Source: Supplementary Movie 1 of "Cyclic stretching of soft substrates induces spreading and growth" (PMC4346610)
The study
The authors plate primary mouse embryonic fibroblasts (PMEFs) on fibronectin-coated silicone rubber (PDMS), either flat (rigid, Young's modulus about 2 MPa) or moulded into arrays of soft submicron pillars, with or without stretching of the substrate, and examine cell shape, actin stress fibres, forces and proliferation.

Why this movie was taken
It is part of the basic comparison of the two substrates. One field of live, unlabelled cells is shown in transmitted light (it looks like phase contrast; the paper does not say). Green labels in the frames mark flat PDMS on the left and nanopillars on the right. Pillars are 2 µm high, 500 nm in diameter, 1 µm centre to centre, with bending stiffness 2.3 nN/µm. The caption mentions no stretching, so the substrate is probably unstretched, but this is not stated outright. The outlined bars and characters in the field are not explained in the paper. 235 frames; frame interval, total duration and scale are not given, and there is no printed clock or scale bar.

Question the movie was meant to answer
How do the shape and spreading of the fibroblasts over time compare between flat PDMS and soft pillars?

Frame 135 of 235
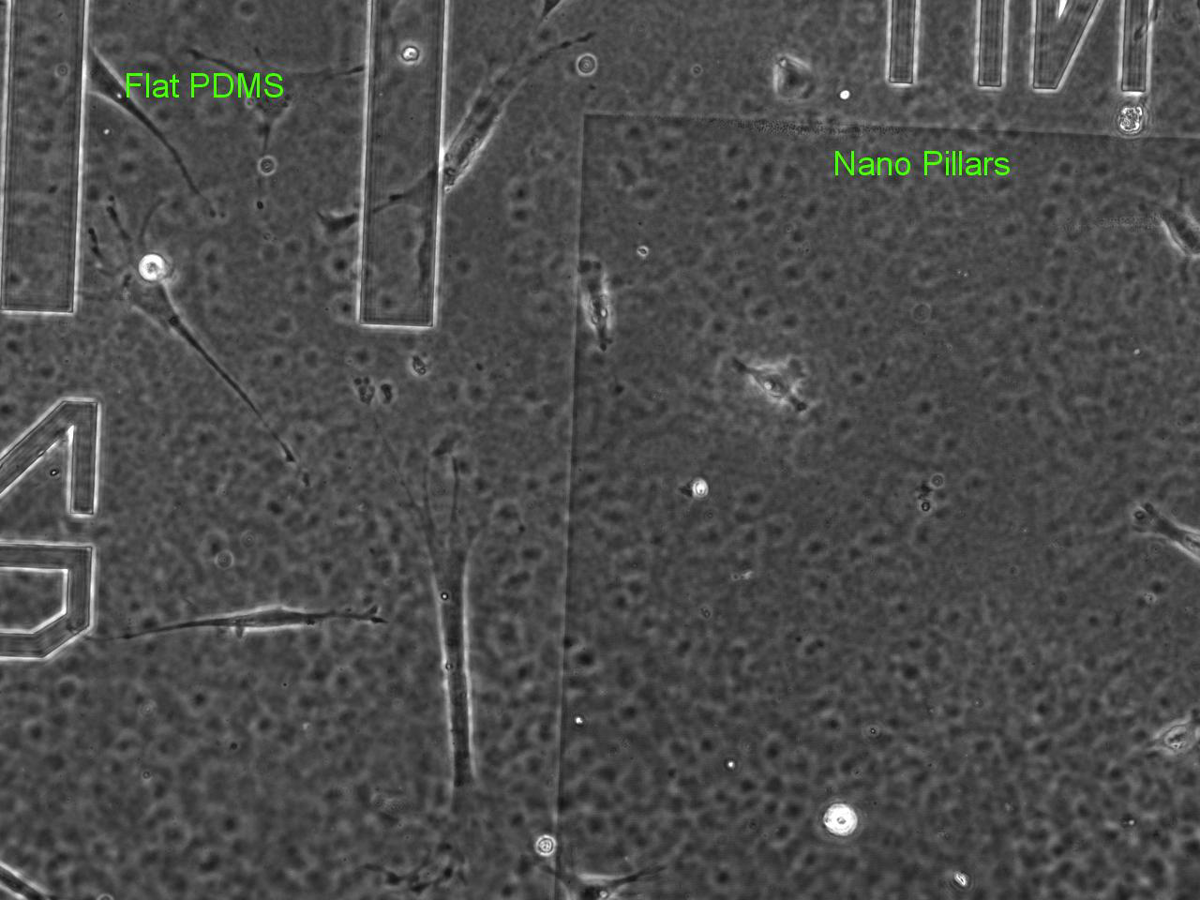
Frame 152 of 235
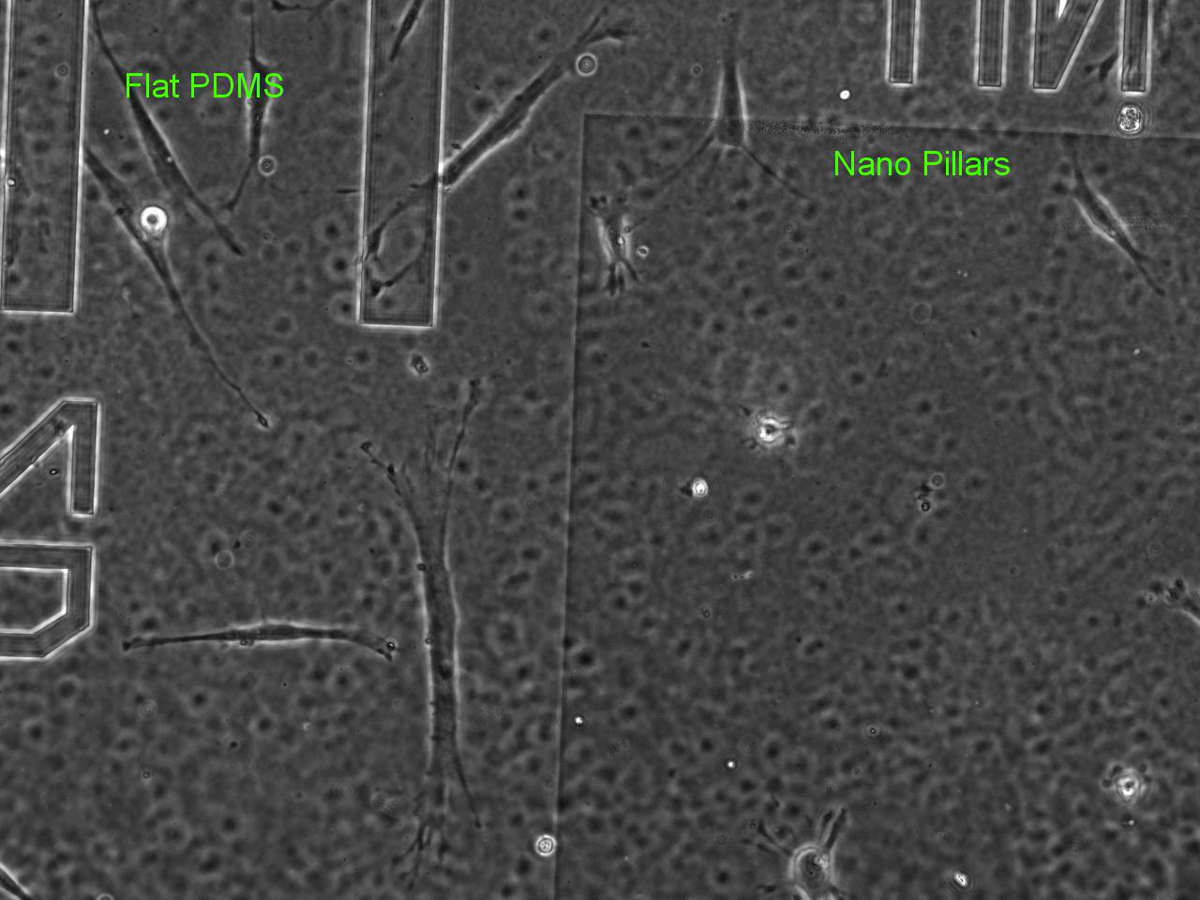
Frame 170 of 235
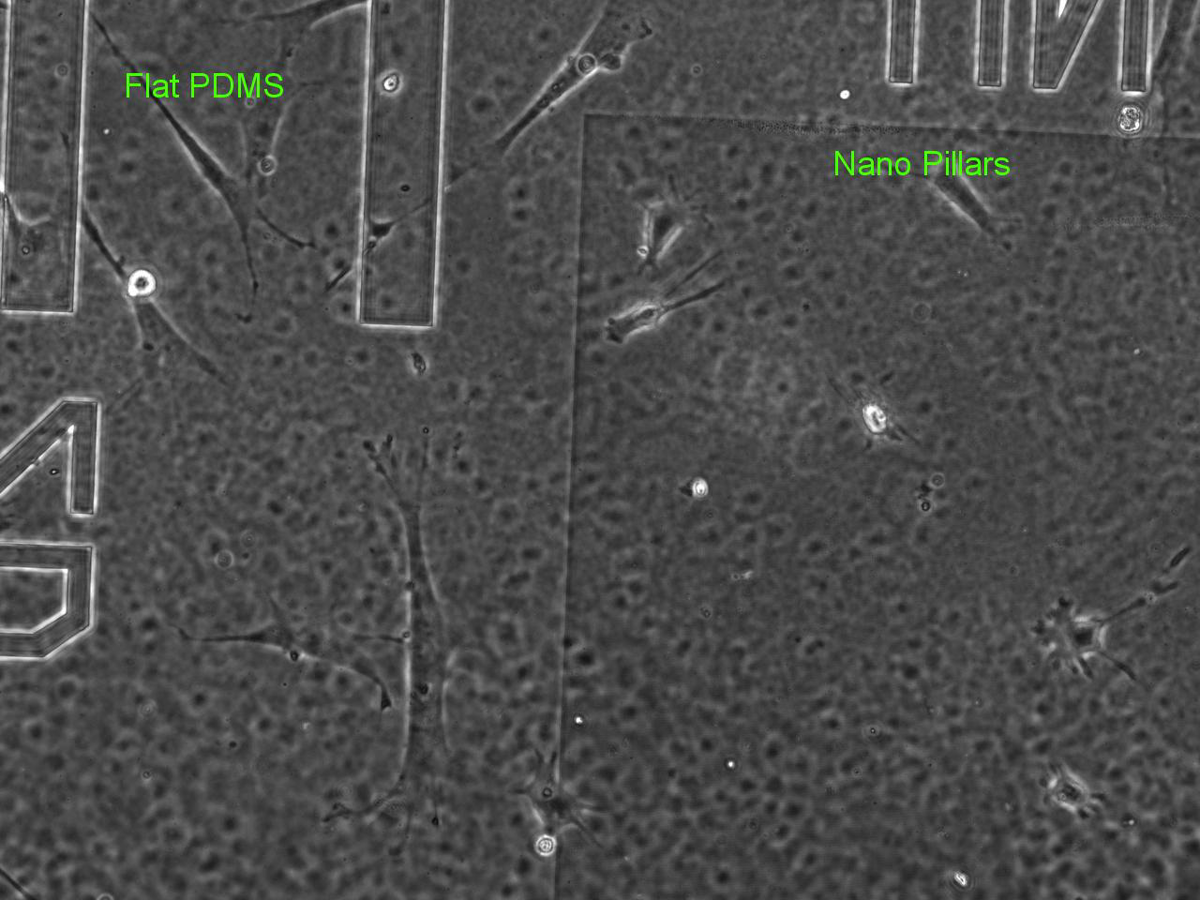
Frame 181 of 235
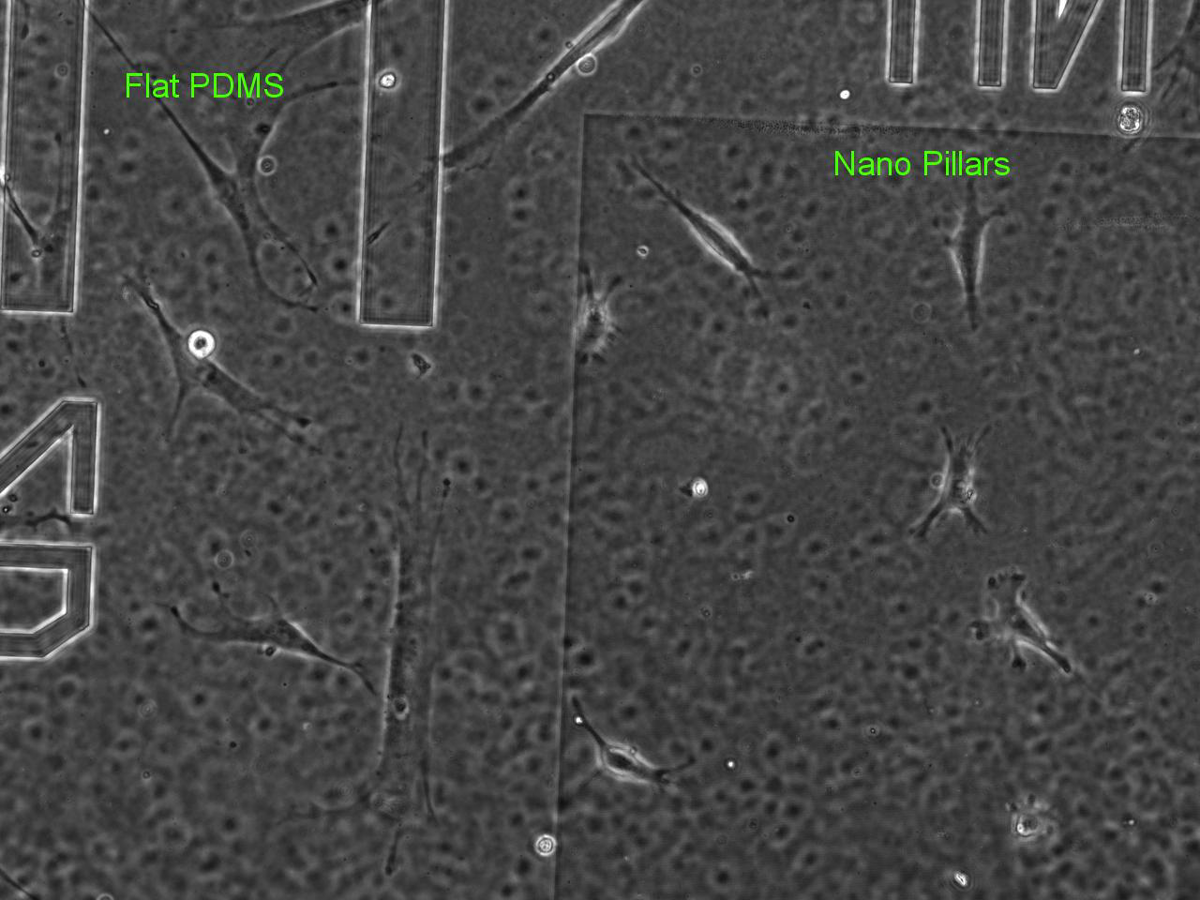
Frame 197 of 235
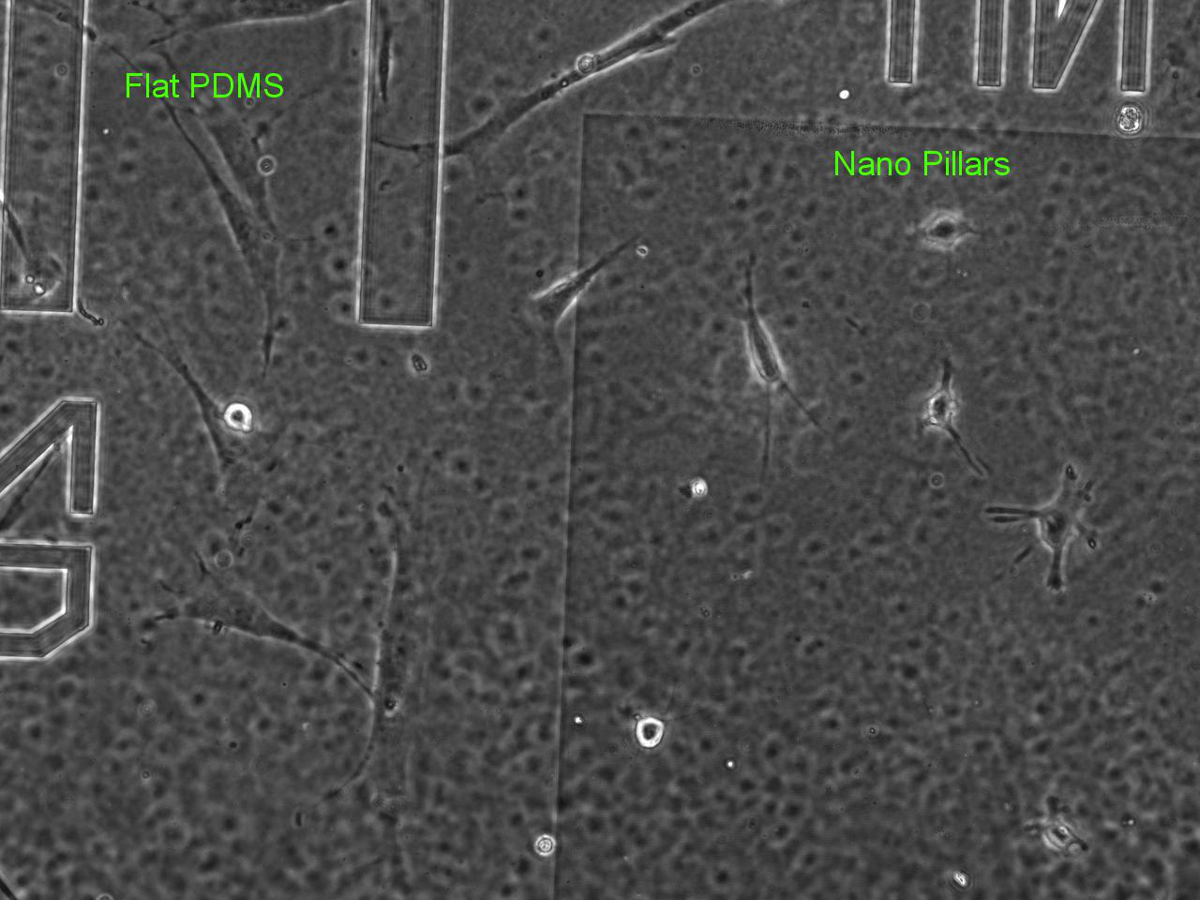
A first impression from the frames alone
Several pillar cells collapse almost together, while flat cells stay extended. At frame 174 four separate pillar cells are compact and bright at once, most of the cells on the array. The central cell was already round at frame 170. By frame 181 most have respread, as bipolar or spiky cells. My notes treated roundings as private events in each cell. With episodes lasting mostly one or two frames, four at once looks like more than casual overlap, although at least one stays round for several frames, which raises chance overlap. Other partial clusters appear at frames 63 and 152. A shared trigger (medium, temperature, vibration, light or a diffusible contraction signal) acting on weakly anchored cells could synchronise collapse. Flat cells would feel the same trigger but hold. That would make the pillar array a sensitive readout of small contractile stimuli. The trigger is a guess.

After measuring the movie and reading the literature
Overlapping cell collapses on pillars fit chance
Fibroblasts on soft pillars keep balling up and spreading again, and the moment when four of seven look round together is no more than cells acting independently would give in this one movie.

What cannot be tested comes first. There is one field, no replicate movie, no environmental log and no applied stimulus, so a cause cannot be tested. What can be tested is whether collapses coincide more than independent cells would produce. They do not, within the power of this movie.

Fibroblasts on the soft pillars extend as bipolar or spiky cells, ball up into a bright compact body, then respread. At frame 174, 4 of 7 cells in the pillar field are compact and 3 of 7 are extended. Flat cells stay long in the frames inspected.

The four did not collapse together. The left-edge cell rounded at 171 and stayed round to about 178. The lowest right cell rounded at 173, the spiky and lower-left cells at 174. The centre and upper-right cells had rounded at 170 and 171 and were already respreading. Three cells rounded again at 176-177. One still frame therefore catches staggered, repeating episodes.

Automatic scoring found 120 onsets after frame 40, with a median interval of 6 frames in linked cells. In a random audit about 29 of 36 were clear roundings and about 7 doubtful; some real ones are also missed. Shifting each cell's train in time keeps its own rhythm but destroys synchrony. Same-frame pairs were 37 against 31.6±5.1 expected (p=0.16). Across 18 analysis settings and 54 tests, none reached p<0.05. Four or more cells round at once occurred in 3 frames against 1.9 expected (p=0.29), and frames 170-174 were not the busiest.

Some results lean the other way. Same-frame pairs were slightly above expectation in all 18 settings, one of six distance tests gave p=0.034, and frame 232 has four onsets at once, though such a peak is unremarkable in the null (p=0.29). The test detects locking of 20% of onsets in 88% of simulations, but 10% in only 28%. A strong shared trigger is unlikely in this field; a weak or rare one remains possible.

The paper cites this movie only for poor spreading. Its Fig. 1 shows small, spiky fixed cells and Fig. 3c low forces on these pillars. Neither shows collapse timing. Contractions do synchronise in 3D tissue models (abstract only), but nothing here calls for that. Repeated rounding is seen; independence is supported statistically; weak anchorage as the cause is inference.

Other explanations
1. Shared trigger driving 20% or more of collapses: about 3%. For: two onsets each at 171 and 174, four at 232. Against: staggered onsets with some cells respreading while others collapse; no excess in pair, window or overlap tests. Needed but impossible here: medium, temperature and stage logs, a replicate field, a defined stimulus.
2. Weak (10% or fewer of onsets) or single rare shared event such as 232: about 6%. For: slight same-frame excess in all 18 settings, power only 28%. Against: a peak of four in one frame has p=0.29 in frames 150-235.
3. Cell-to-cell signalling: about 1%. For: p=0.034 at 250-450 px. Against: no excess among closer pairs (60-250 px: 4 vs 5.5 same-frame, 15 vs 16.2 within one frame).
4. Focus or illumination artefact: below 1%. Shapes contract while neighbours in the same frame stay extended; drift is small.
5. Mitotic rounding: unlikely for repeated episodes; the same cells round again within a few frames, and I saw no daughters in the pillar frames viewed. Not scored for every event.

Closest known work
Nearest opened: PMC4346610 (source; passages and figures). Same cells and pillars, poor spreading and fewer stable edges in fixed cells; it gives no live timing. Since synchrony is unsupported, nothing new remains from this finding beyond the visible repeated rounding.
PMC7710677 (opened, passages): local Rho and myosin contraction pulses in adherent cells; cell-autonomous pulsing, but subcellular, not whole-cell rounding.
PMC3653915 (opened, passages): myofibroblast calcium oscillations and small periodic contractions; subcellular.
PMC2711623 (opened, passages): cells influence neighbours at long range on fibrin, within about 50 microns on linear gels; shape and alignment, not timed collapse.
PMC13738475 (opened; only the abstract is available): contractions synchronise between neighbouring cells and spheroids in 3D matrices. This is the real synchrony the finding would need, but in tissue-like cultures, not sparse cells on pillars.

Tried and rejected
The first detector run gave no output; rewritten in a check. Pooled jitter gave counts at or below chance (upper-tail p up to 1.0), because it also moves repeats of one cell; replaced by rigid shifts of each cell's train. Linking is uncertain: 16 to 62 trains depending on settings, versus about seven cells at a time, but conclusions do not change. Brightness-phase locking and distance dependence gave no corrected effect. Flat-side bright blobs were dominated by persistent round bodies and could not serve as a rate control. Frames 1-40 were excluded because freshly plated cells are round.

